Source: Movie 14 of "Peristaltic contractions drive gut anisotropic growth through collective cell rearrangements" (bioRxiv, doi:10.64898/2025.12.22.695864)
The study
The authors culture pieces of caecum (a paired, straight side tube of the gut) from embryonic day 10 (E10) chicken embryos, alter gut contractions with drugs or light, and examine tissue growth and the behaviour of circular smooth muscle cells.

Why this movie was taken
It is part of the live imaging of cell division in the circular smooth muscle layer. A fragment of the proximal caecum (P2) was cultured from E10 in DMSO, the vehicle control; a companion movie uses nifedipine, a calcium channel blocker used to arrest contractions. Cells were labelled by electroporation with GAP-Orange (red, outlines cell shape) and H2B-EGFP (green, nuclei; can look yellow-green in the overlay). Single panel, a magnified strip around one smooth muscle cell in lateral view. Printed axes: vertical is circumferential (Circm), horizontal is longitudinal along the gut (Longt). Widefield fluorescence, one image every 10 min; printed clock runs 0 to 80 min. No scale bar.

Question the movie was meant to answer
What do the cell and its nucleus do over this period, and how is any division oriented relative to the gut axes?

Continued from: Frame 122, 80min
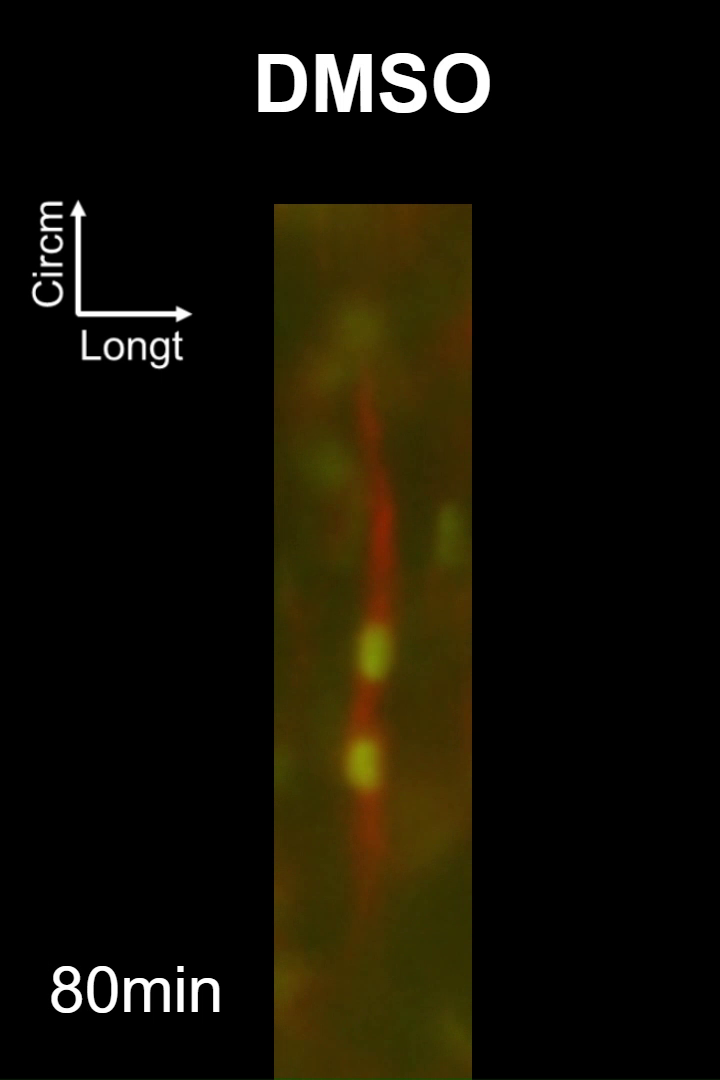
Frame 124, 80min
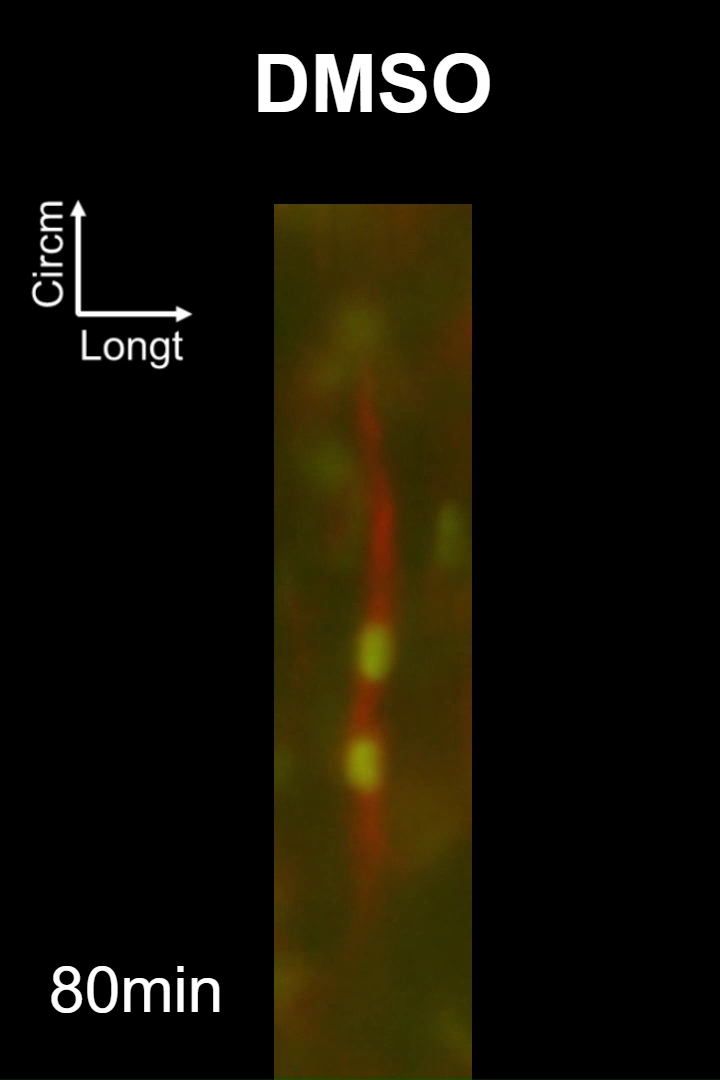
The daughters show nothing new here, because the clock still reads 80 min and this is the last time point held on screen. Both H2B-EGFP nuclei keep their oval shape, spacing and near-circumferential alignment, and GAP-Orange still links them and fills both processes, so no biological time has passed.

The record therefore ends with two daughter nuclei in line around the gut and each daughter apparently keeping one parental arm. It cannot show whether the nuclei would have kept spreading, when abscission occurs, or whether each daughter later grows a new process on the side facing its sister, which it would probably need to regain a two-armed spindle shape. Nor can it show whether the brighter shorter process was really growing, since that rests on a single interval and a faint, blurred tip.

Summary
Circular smooth muscle cells contract around the gut tube, so embryonic cells must divide while stretched along its circumference. This vehicle-treated cell began with one elongated nucleus and two long processes (0 min). By 10 min its nucleus had turned closer to the circumference without measurable compaction, and at 20 min H2B-EGFP marked probable chromosome condensation. At 30 min, chromatin formed a metaphase plate across the cell, as expected for a spindle pointing around the circumference. Chromatids had separated along that axis by 40 min, when the cell body was swollen between them, and moved further apart by 50 min, when the same region had narrowed to a waist, very probably a cytokinetic furrow. From 60 to 80 min, both chromatin masses enlarged, softened and became oval, consistent with decondensation inside re-forming nuclei. A GAP-Orange node, possibly membrane around a midbody, lay near the midpoint of the bridge at 60–70 min and faded by 80 min. Nuclear spacing paused at 60 min, then grew by about 12% and 5%. GAP-Orange showed both processes persisting throughout, so each daughter apparently inherited one arm, although a membrane-labelled link remained. Motors, cortical cues and tension, which probably position the spindle, were not labelled or measured.

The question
The nucleus divides circumferentially, along the cell's own long axis, while the cell keeps its elongated outline. The movie answers this clearly for nuclear division in this one cell. The transverse plate at 30 min predicts the axis, the separated chromatids at 40 and 50 min demonstrate it at 3–5° from the circumference, and the daughter nuclei at 60–80 min remain within about 10°. Completion of cell division is only partly answered: the waist at 50 min shows the equator pinching in, but abscission is not resolved. In the companion nifedipine movie, the dividing cell also forms a transverse plate and separates its chromatids within about 10° of the circumference by 40 min. Ongoing contraction is therefore probably not required for this orientation, but one cell per condition cannot show how tightly it is controlled.

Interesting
1. The cell kept both processes through mitosis, with only local swelling that peaked at 40 min. Elongated endothelial cells can likewise keep their interphase shape through mitosis (PMC7619237), as can cells confined in collagen (PMC4872764). Retained arms could preserve polarity and tissue connections. Confidence is fairly high, though an overlapping labelled neighbour could contribute. Sparse confocal imaging with adhesion markers, plus laser cutting of one process, would test this.

2. The nucleus halved its tilt, from about 16° to 8°, before its chromatin condensed, and the chromatids then separated 3–5° from the circumference, close to the line of the cell. The cell's geometry could align first the nucleus and then the spindle; the movie does not separate an effect of nuclear orientation from one of cell shape. In collagen, the long axis of elongated mitotic cells predicts the division axis (PMC4872764). Confidence is low to moderate, from one cell in projection. Three-dimensional spindle and LGN/NuMA imaging while altering stretch or cell shape could separate these cues.

3. The daughters apparently inherited arms of unequal length, so they may start with different contacts. In endothelial cells that divide without rounding, interphase shape shapes the symmetry of division (PMC7619237); whether that holds here is unknown. Unequal inheritance is moderately certain. The membrane link at 80 min, 40–50 min after anaphase onset, is no evidence of delay, because abscission in cultured human cells often takes about an hour after the bridge forms (PMC10390626) and touching daughters would look similar. Longer tracking with midbody markers and photobleaching of a cytoplasmic reporter would test both.

